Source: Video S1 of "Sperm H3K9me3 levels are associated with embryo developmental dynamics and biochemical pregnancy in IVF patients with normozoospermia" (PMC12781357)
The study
The authors measure H3K9me3 relative to histone H3 in surplus sperm from normozoospermic men in IVF couples, and ask whether it relates to early embryo development, filmed in a time-lapse incubator, and to pregnancy.

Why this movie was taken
It is one of four example videos, one for each class of behaviour of nucleolar precursor bodies (NPBs), structures inside the pronuclei of the zygote. The authors score where NPBs lie relative to the junction between the two pronuclei. One live human zygote from routine IVF culture is shown in a single panel, unlabelled, in greyscale transmitted light, with no experimental treatment. The sperm group it came from is not given. The frame labels read Well 7 and a clock in hours, 24.5 h to 28.5 h; the clock's zero is not stated. The paper gives 15 min between images, but 25 frames over this span suggest about 10 min. No scale bar.

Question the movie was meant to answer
Where are the NPBs within the pronuclei, and does their arrangement change or stay the same over time?

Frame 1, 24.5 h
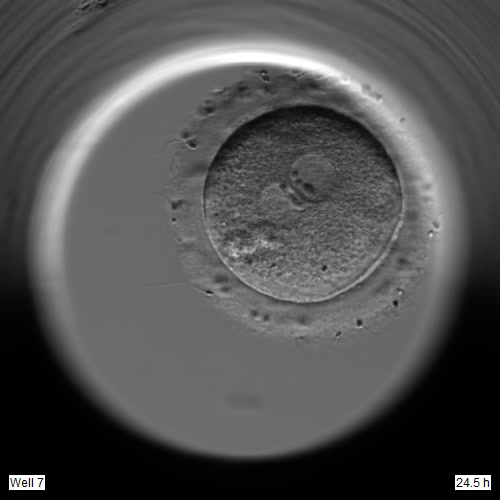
This is a live human zygote inside its zona pellucida, where many sperm with visible tails remain stuck; one sperm has normally entered and triggered completion of egg meiosis. Maternal and paternal genomes are still in separate pronuclei, which, as known from other work, microtubules and dynein draw together while DNA replicates. NPBs are dense, largely protein bodies that act as precursors of nucleoli, with heterochromatin around them. In other zygotes, NPBs and chromatin gather where the pronuclei meet, near the centrosomes, which probably helps the spindle capture both chromosome sets after envelope breakdown. The movie asks whether NPBs hold such an arrangement or move; it cannot show H3K9me3 itself.

The zygote is now at a late-looking pronuclear stage: two intact pronuclei lie close together near the cell's middle, and there is no furrow. Both are already polarised. Several NPBs, dark by their optical density, line the facing sides, including one conspicuously large body in the larger pronucleus, while the far sides look clear and smooth. Pronuclear size alone cannot securely tell me which is paternal, and one focal plane may hide NPBs above or below. Coarse granular cytoplasm near the cortex, beyond the smaller pronucleus, probably reflects uneven organelle distribution.

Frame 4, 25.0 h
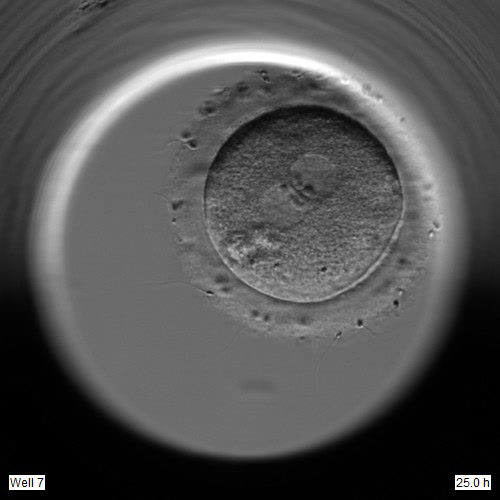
The zygote keeps both pronuclei polarised for this half hour: the NPBs stay lined up along the two facing envelopes and none visibly moves into the clear far sides. The large NPB keeps its place at the junction, and the smaller bodies shift only slightly against one another, no more than the focal plane's wobble could produce. Freely diffusing bodies would be expected to spread out in time, so they are probably held by their surrounding heterochromatin, which in other zygotes is linked through the nuclear envelope to microtubules and dynein near the centrosomes. Slow diffusion in a crowded nucleus could also contribute.

The pronuclei remain separate and closely apposed, with no sign of envelope breakdown. The lower-contrast pronucleus has a fainter outline, but this comes and goes with focus. The earlier size difference now looks unreliable, because this pronucleus appears about as large as its partner when more of its outline can be seen.

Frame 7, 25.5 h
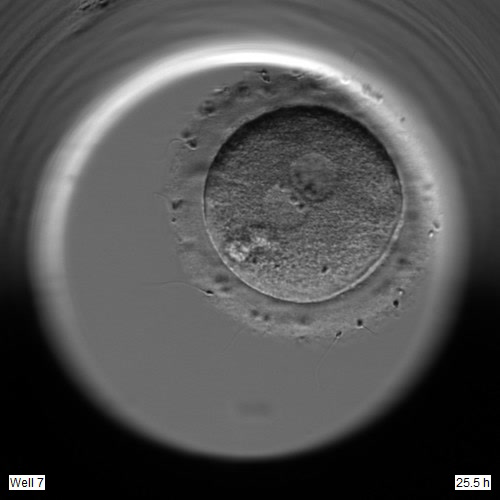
The zygote keeps both sets of NPBs against the junction, and the main change is that the lower-contrast pronucleus now shows its NPBs as separate bodies. Its facing row, a blurred streak at 25.0 h, appears by 25.1 h as two sharp, round NPBs side by side against the envelope, and they stay there to 25.5 h. A third body at one end of the row fades to a trace at the same time. Because two bodies sharpen as their neighbour fades, a slight tilt of the pronucleus or a change of optical level is more likely than new NPBs forming, though a turn driven by microtubule forces would look the same.

In the pronucleus with the clearer outline, two small bodies along one flank and the large body nearest the partner keep roughly the places they have held since 24.5 h, and the far side stays clear. This steadiness over an hour fits NPBs held through their attached chromatin.

The large NPB becomes lobed by 25.5 h, with a smaller dark body at its edge, so it may be several overlapping bodies; splitting is less likely, since NPBs elsewhere tend to fuse. Both envelopes remain intact.

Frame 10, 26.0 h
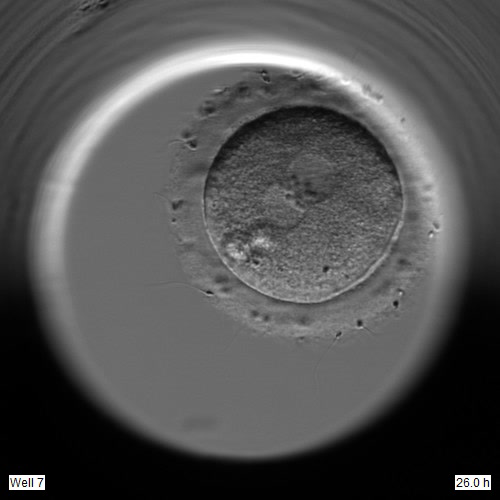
The zygote holds its NPBs at the pronuclear junction for another half hour, but the large NPB comes apart in the image. In the clearer pronucleus, the lobed body of 25.5 h appears from 25.7 h as a smaller round NPB and an elongated dark one that stays nearest the partner, about a fifth of the pronuclear diameter apart. Overlapping bodies that shift or tilt out of line explain this best, though separation of touching NPBs cannot be excluded in one plane. The small flank bodies keep their places and the far half stays empty.

In the partner, one of the two round NPBs fades at 25.7 h while the other stays distinct. Between 25.5 and 25.9 h it shifts along the facing envelope, away from its fading neighbour, in steps small enough to follow, then holds until 26.0 h. It is therefore probably the same body, sliding with its attached chromatin or carried by a slight turn of the pronucleus. The polarity lasts even though single positions do not, which fits loose tethering to one side of the envelope better than a rigid array.

The clearer pronucleus's rim sharpens and then fades again, so this is focus, not envelope breakdown. Near the cortex, the coarse granules have drawn into two more compact clumps.

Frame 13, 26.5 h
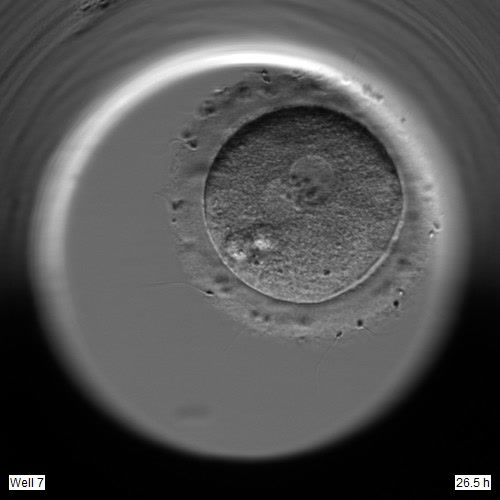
The zygote keeps its NPBs in nearly the same polarised arrangement for this half hour, so the local shifting seen earlier has slowed or paused. In the clearer pronucleus, three small bodies keep almost the same spacing along one flank, and the larger dark body stays nearest the junction, while the far half remains empty. The partner's distinct NPB also stays at its place on the facing envelope. Neighbours that keep their spacing are probably held by a shared chromatin scaffold, though crowding would also slow them.

The larger body changes outline, from elongated to rounder to lobed. It could be several touching NPBs seen at slightly different levels, or one in slow fusion, but no stepwise merging is visible and the small bodies stay separate.

The clearer pronucleus has a sharp, continuous rim at 26.5 h, so its envelope is still intact. Its partner's outline fades again, as it has before with focus, while its NPB persists, so this is not evidence of breakdown.

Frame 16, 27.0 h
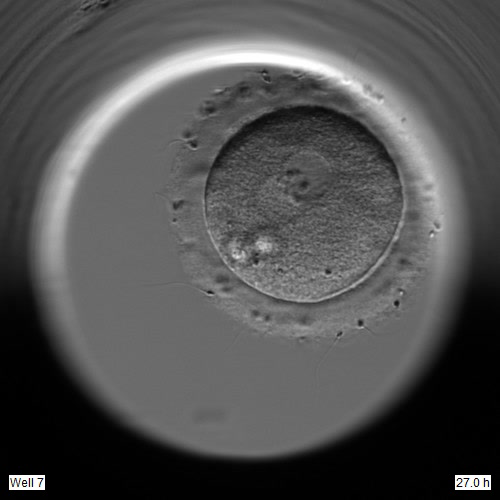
The zygote keeps its NPBs biased toward the junction, but after the quiet spell they regroup. At 26.7 h the clearer pronucleus still has its familiar pattern. By 26.9 h the pronucleus has started to slide sideways along the junction, and by 27.0 h it has moved by about a tenth of its diameter. Within it, the round body that lay inside the flank group moves in the same direction, by nearly a fifth of the diameter relative to the pronuclear rim, and ends beside the outermost flank body at the envelope. Its distance from the junction hardly changes, so it moves along the facing half, not out of it, and the far half stays empty.

The shift runs over two successive frames and the rim moves too, so it is probably real: microtubule forces may turn or push the pronucleus, with NPBs following through their attached chromatin. A tilt could add to it. The large dark body, elongated or lobed until 26.9 h, looks rounder at 27.0 h, with a fainter curved band along the facing rim. A different optical level could produce this, so it is not good evidence of fusion.

The partner's NPBs near the junction are only faint at 27.0 h. The clearer pronucleus still has a traceable rim and smooth interior, so its envelope is probably intact; the partner's faint outline remains inconclusive.

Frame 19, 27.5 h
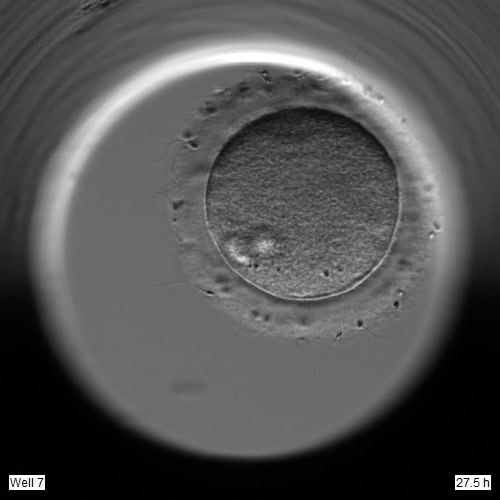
The zygote has now broken down its pronuclear envelopes and entered its first mitosis. At 27.2 h the clearer pronucleus still has a traceable rim, but its NPBs have lost much of their contrast and are still confined to the half nearest the junction. By 27.4 h no NPB can be made out and only a faint smooth patch marks the pronucleus; by 27.5 h granular cytoplasm fills the region. This is not a focus change like the earlier fadings, because cytoplasmic bodies near the cortex and sperm on the zona stay sharp.

NPBs thus fade about ten minutes ahead of the envelope. The same order is known from other human zygotes, where NPBs shrink and vanish before the pronuclear membranes go (PMC4380896). In other cells, rising CDK1 activity phosphorylates lamins, nuclear pore proteins and nucleolar proteins, which would explain why both disappear so close together. In this pronucleus the NPBs kept their bias toward the junction until they dissolved, probably leaving chromatin clustered where the spindle forms, though neither is visible here.

The cell outline shrinks by about 3% across, beginning at 27.2 h while the rim is still there, and flattens on one side. Rising cortical tension at mitotic entry is a possible cause; there is no furrow.

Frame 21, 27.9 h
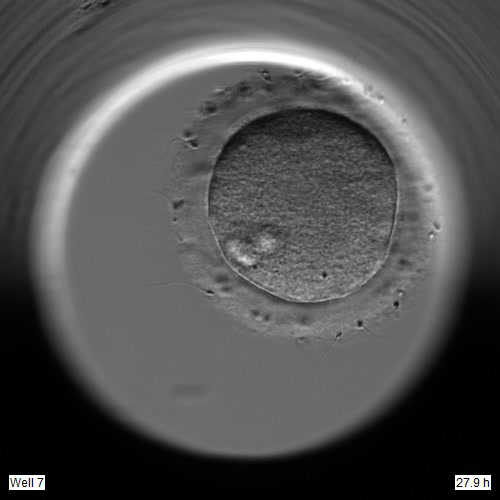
The zygote is in mitosis and is changing shape without yet dividing. No pronucleus or NPB returns, and fine, even granules fill the space where they lay, which confirms that the envelopes really broke down. The spindle and chromosomes stay invisible in this light.

The cell's surface is now the active part. From 27.5 to 27.9 h its nearly circular outline flattens step by step along both flanks and beside the coarse cortical granules, leaving blunt corners between. The cell narrows slightly across the flanks but hardly changes lengthwise, so this looks more like reshaping than volume loss. Changing actomyosin tension at the cortex probably drives it, although a slight roll of the cell could contribute. Flattening on several sides is not a furrow, and in other human zygotes cleavage usually follows breakdown by two hours or more, so the spindle is probably still assembling.

The coarse granules keep their place near the cortex, so their asymmetry does not depend on intact pronuclei.

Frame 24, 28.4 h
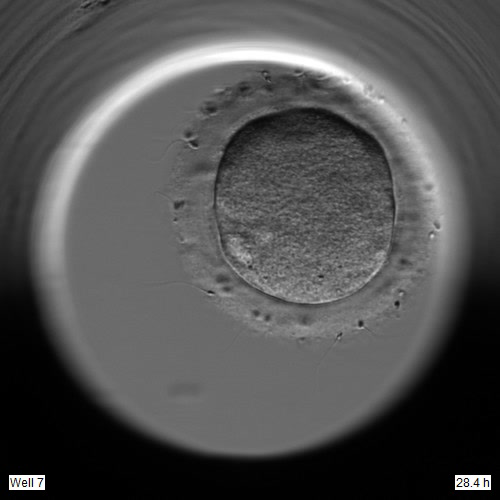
The zygote keeps reshaping in mitosis, with no furrow yet. Its two flanks straighten further and the cell narrows across them by about 5%, mostly by 28.2 h, while its length hardly changes, so it is now slightly elongated. The sperm on the zona stay in place, so the cell itself is changing within a fixed shell. Cortical actomyosin tension remains the likely cause; the cell could be bulging in depth, which this single plane cannot show, so the narrowing need not mean lost volume. Whether the long axis matches the spindle cannot be told, because spindle and chromosomes stay hidden.

The coarse cortical granules, which had kept their place through envelope breakdown, now change: the inner part of the patch fades from 28.0 h, while the part nearest the cortex persists. Organelles may be dispersing as the mitotic cytoskeleton reorganises, or a slight roll may have moved some out of focus. No pronuclei reform, as expected about an hour after breakdown.

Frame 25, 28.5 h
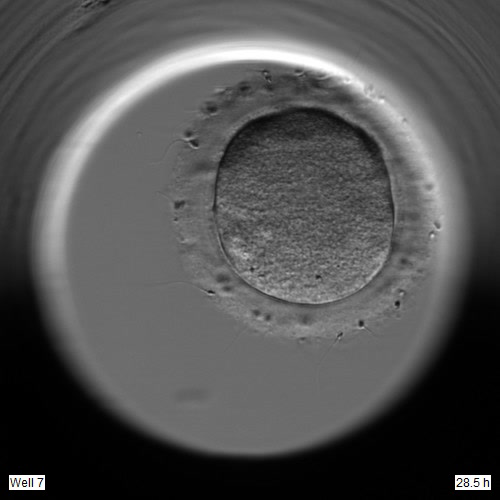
The zygote is still in mitosis and undivided when the movie ends, about an hour after envelope breakdown. In this last step its overall width and length hold nearly steady, so the earlier narrowing has paused, but the cortex is still reshaping locally. The shoulders flatten slightly, most clearly on the side away from the coarse granules, and the flanks meet them at blunt angles. These angles point outward, so they are not an early furrow. Locally uneven actomyosin tension is probably the cause, though a slight roll could also contribute. The coarse granules near the cortex remain, while a few small dark ones fade, which could be movement out of focus.

For the NPBs, the movie shows a lasting bias toward the pronuclear junction, with local shifts, until they fade at 27.2 h and are gone by 27.4 h. It cannot show whether this helped chromosome capture, because neither spindle nor chromosomes are visible and division is not reached.

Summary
The zygote brings two parental genomes together for one division. In other zygotes, microtubules and dynein draw the pronuclei together and gather NPBs, with their heterochromatin, at the junction near the centrosomes. Here the pronuclei are already apposed and polarised at 24.5 h, with NPBs along the facing sides and the far sides clear. The large NPB of the clearer pronucleus resolves into two bodies at 25.7 h, and one NPB of its partner shifts along the facing envelope by 25.9 h. After a quiet spell around 26.5 h, the clearer pronucleus slides sideways along the junction at 26.9 to 27.0 h and one of its NPBs moves toward the flank. The bias lasts throughout, which fits loose tethering through chromatin. At 27.2 h the NPBs fade while the rim is still there, by 27.4 h they are gone, and by 27.5 h no pronucleus is visible: the zygote has entered mitosis, probably through rising CDK1 activity. The cell starts to narrow at 27.2 h, and its flanks have flattened by 27.9 h. By 28.5 h it is roughly a tenth narrower than at the start but about as long, probably through changing actomyosin tension. No furrow forms, as expected within an hour or so of breakdown (about 2.5 h to furrowing in other human zygotes, PMC11199590), and spindle and chromosomes stay invisible.

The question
The movie answers this partly: clearly for the overall arrangement, less so for single bodies. The NPBs lie toward the junction in both pronuclei at 24.5 h. In the clearer pronucleus they stay in the half facing its partner at 25.5 h and 27.0 h, until they fade at 27.2 h. The arrangement therefore keeps its polarity while single bodies regroup along the junction. The partner's NPBs also lie on its facing side when visible, but its fading outline makes its late pattern uncertain. One focal plane cannot count all NPBs, fully separate sliding from pronuclear rotation, or prove fusion or splitting. Frames from 27.4 h on contain no NPBs to score.

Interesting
NPBs fade about ten minutes before the pronuclear rim disappears. Mitotic kinases may dismantle NPBs before the envelope opens. Confidence is moderate: the class 2 example zygote also has smooth, NPB-free pronuclei with rims just before breakdown, and the order is described in other human zygotes (PMC4380896), but focus and ten-minute sampling limit it. Fast z-stacks with labelled nucleophosmin and lamin, in donated research or mouse zygotes, would test it.

The zygote narrows from NPB fading onward without a furrow. Mitotic changes in cortical tension could cause this, and the long axis might predict the spindle axis. The class 2 and class 4 example zygotes stay nearly round for about an hour after breakdown, while the class 3 one also becomes blunt-cornered, so this reshaping is not a fixed step at this time. I am confident of the narrowing in this plane, but not of its cause or any volume change. Three-dimensional imaging of actin and spindle, with myosin inhibition in mouse zygotes, would test it.

The coarse cortical granules gather into two compact clumps from about 26.0 h, before mitosis; the inner clump fades from 28.0 h and the rest looks more diffuse by 28.5 h. Organelles may cluster before and disperse during mitosis as the cytoskeleton changes. Confidence is low, since focus or cell roll could contribute. Labelling mitochondria, endoplasmic reticulum and lipid in z-stacks would identify them.

